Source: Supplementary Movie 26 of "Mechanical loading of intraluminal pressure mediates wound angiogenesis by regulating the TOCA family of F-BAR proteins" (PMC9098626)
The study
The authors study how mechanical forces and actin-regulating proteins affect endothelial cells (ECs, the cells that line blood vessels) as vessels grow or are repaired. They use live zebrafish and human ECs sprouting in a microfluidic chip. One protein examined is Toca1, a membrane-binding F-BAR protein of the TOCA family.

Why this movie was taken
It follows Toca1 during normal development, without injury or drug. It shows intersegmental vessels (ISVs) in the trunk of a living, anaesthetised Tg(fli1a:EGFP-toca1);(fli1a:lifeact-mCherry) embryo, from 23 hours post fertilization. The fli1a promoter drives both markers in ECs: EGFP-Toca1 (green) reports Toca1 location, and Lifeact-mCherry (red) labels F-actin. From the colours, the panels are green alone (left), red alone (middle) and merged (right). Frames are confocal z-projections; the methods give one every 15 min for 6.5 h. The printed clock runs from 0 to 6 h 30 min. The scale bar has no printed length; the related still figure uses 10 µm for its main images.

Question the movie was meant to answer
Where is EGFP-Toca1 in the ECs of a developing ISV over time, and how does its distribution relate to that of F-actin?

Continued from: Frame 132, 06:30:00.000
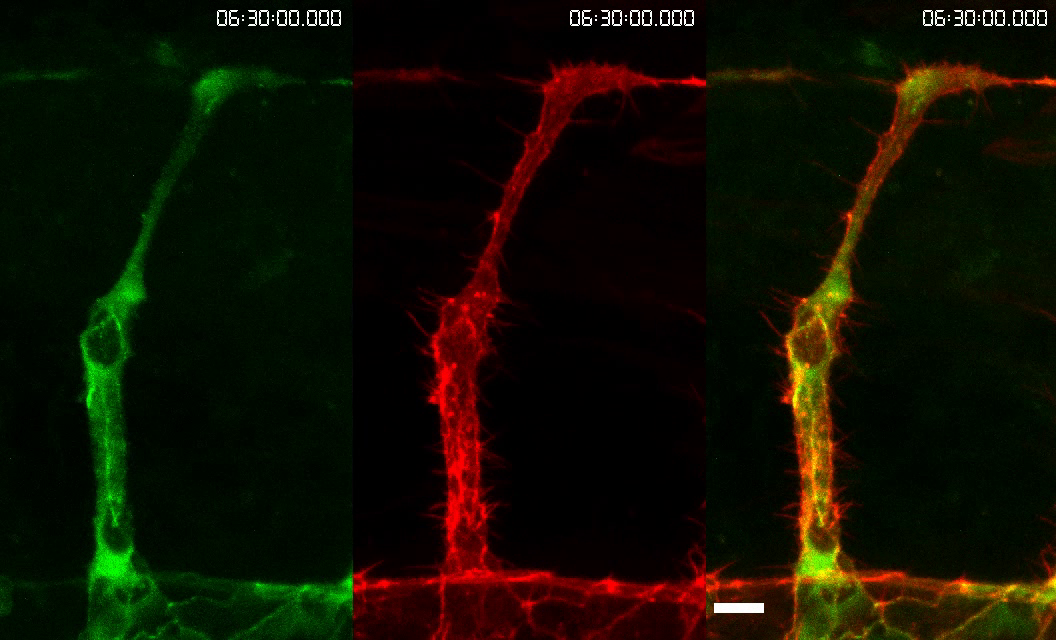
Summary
Endothelial tip cells climb between somites towards VEGF, using actin to protrude while keeping contact with cells behind. At 0:00 the sprout was short and blunt on the dorsal aorta, about 20 µm tall if the bar is 10 µm, and rich in F-actin and filopodia. Its front polarised by 0:45, then advanced in steps, surging between 1:15 and 1:30 and again by 2:15. By 2:45 two Toca1-free ovals, probably nuclei, lay at different heights, suggesting a tip cell with a stalk cell behind. The front paused at about 63 µm until 3:30 and steered. A thin process then extended dorsally, fastest between 4:15 and 5:00, while the probable tip nucleus lagged. By 5:30 the front had reached dorsal level, near 100 µm, and turned along the trunk. By 6:30 one arm met or overlapped what is probably another cell at the field's edge; joining to the other neighbour was not seen. The taller neighbour lost filopodia, rounded and formed lobes at 2:15 to 2:30, perhaps dividing. Toca1 began as mainly cytoplasmic signal, then repeatedly formed spots, mesh and lines. The sprout is followed across two field shifts; its base, ovals and one Toca1 spot match across the second.

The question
The movie answers partly. EGFP-Toca1 mostly fills EC cytoplasm, with a smaller pool in puncta and lines. That pool appears in the leading process (0:45, 2:15 to 4:00, 4:45 to 5:00, 5:15 to 6:15), on the flank (1:00 to 2:00), around and across the probable nuclei (2:45 onward, intermittently) and lengthwise in the stalk (3:30 to 3:45, 5:30 to 6:30). Many of these structures overlap bright F-actin, but some match it poorly, and actin-rich filopodia remain largely Toca1-poor throughout, although their small volume would also make a cytosolic protein look faint. Toca1 therefore seems to join selected actin sites, often left behind by the front. Projection can make separate structures overlap, no membrane or junction marker is present, and 15-minute sampling cannot establish whether Toca1 or actin arrives first.

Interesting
First, several Toca1 foci stay at nearly constant height while the front moves past. One lasts from 2:15 to 4:00, rising only from about 51 to 59 µm as the front reaches 70 µm; the streak at the turn stays near 92 µm from 5:30 to 6:15. They could be fixed sites where membrane bends and branched actin or endocytosis is organised; in cultured cells Toca-1 with N-WASP forms endocytic tubules (PMC2921345). I am fairly sure they persist but not of their function. Imaging every few seconds with a cytosolic control, Arp2/3, clathrin or adhesion reporters, and Toca1 loss would test it.

Second, a lengthwise Toca1 line sharpens in the stalk by 6:30, largely overlapping F-actin. It may be a junction lengthening as cells overlap, or an actin cable. I favour a junction, with moderate confidence, because endothelial cells in these vessels move over one another by actin-driven protrusions that elongate junctions (PMC6119192). A VE-cadherin or ZO-1 reporter would decide, and laser cutting would reveal tension.

Third, the leading process roughly doubles in length from 3:45 to 4:45 while the probable nucleus stays behind, so protrusion and nuclear movement seem uncoupled. Confidence is moderate, because nuclei are unlabelled and Toca1 strands repeatedly cross the ovals. A nuclear marker, with acute inhibition of myosin or Arp2/3, would show what drives each.

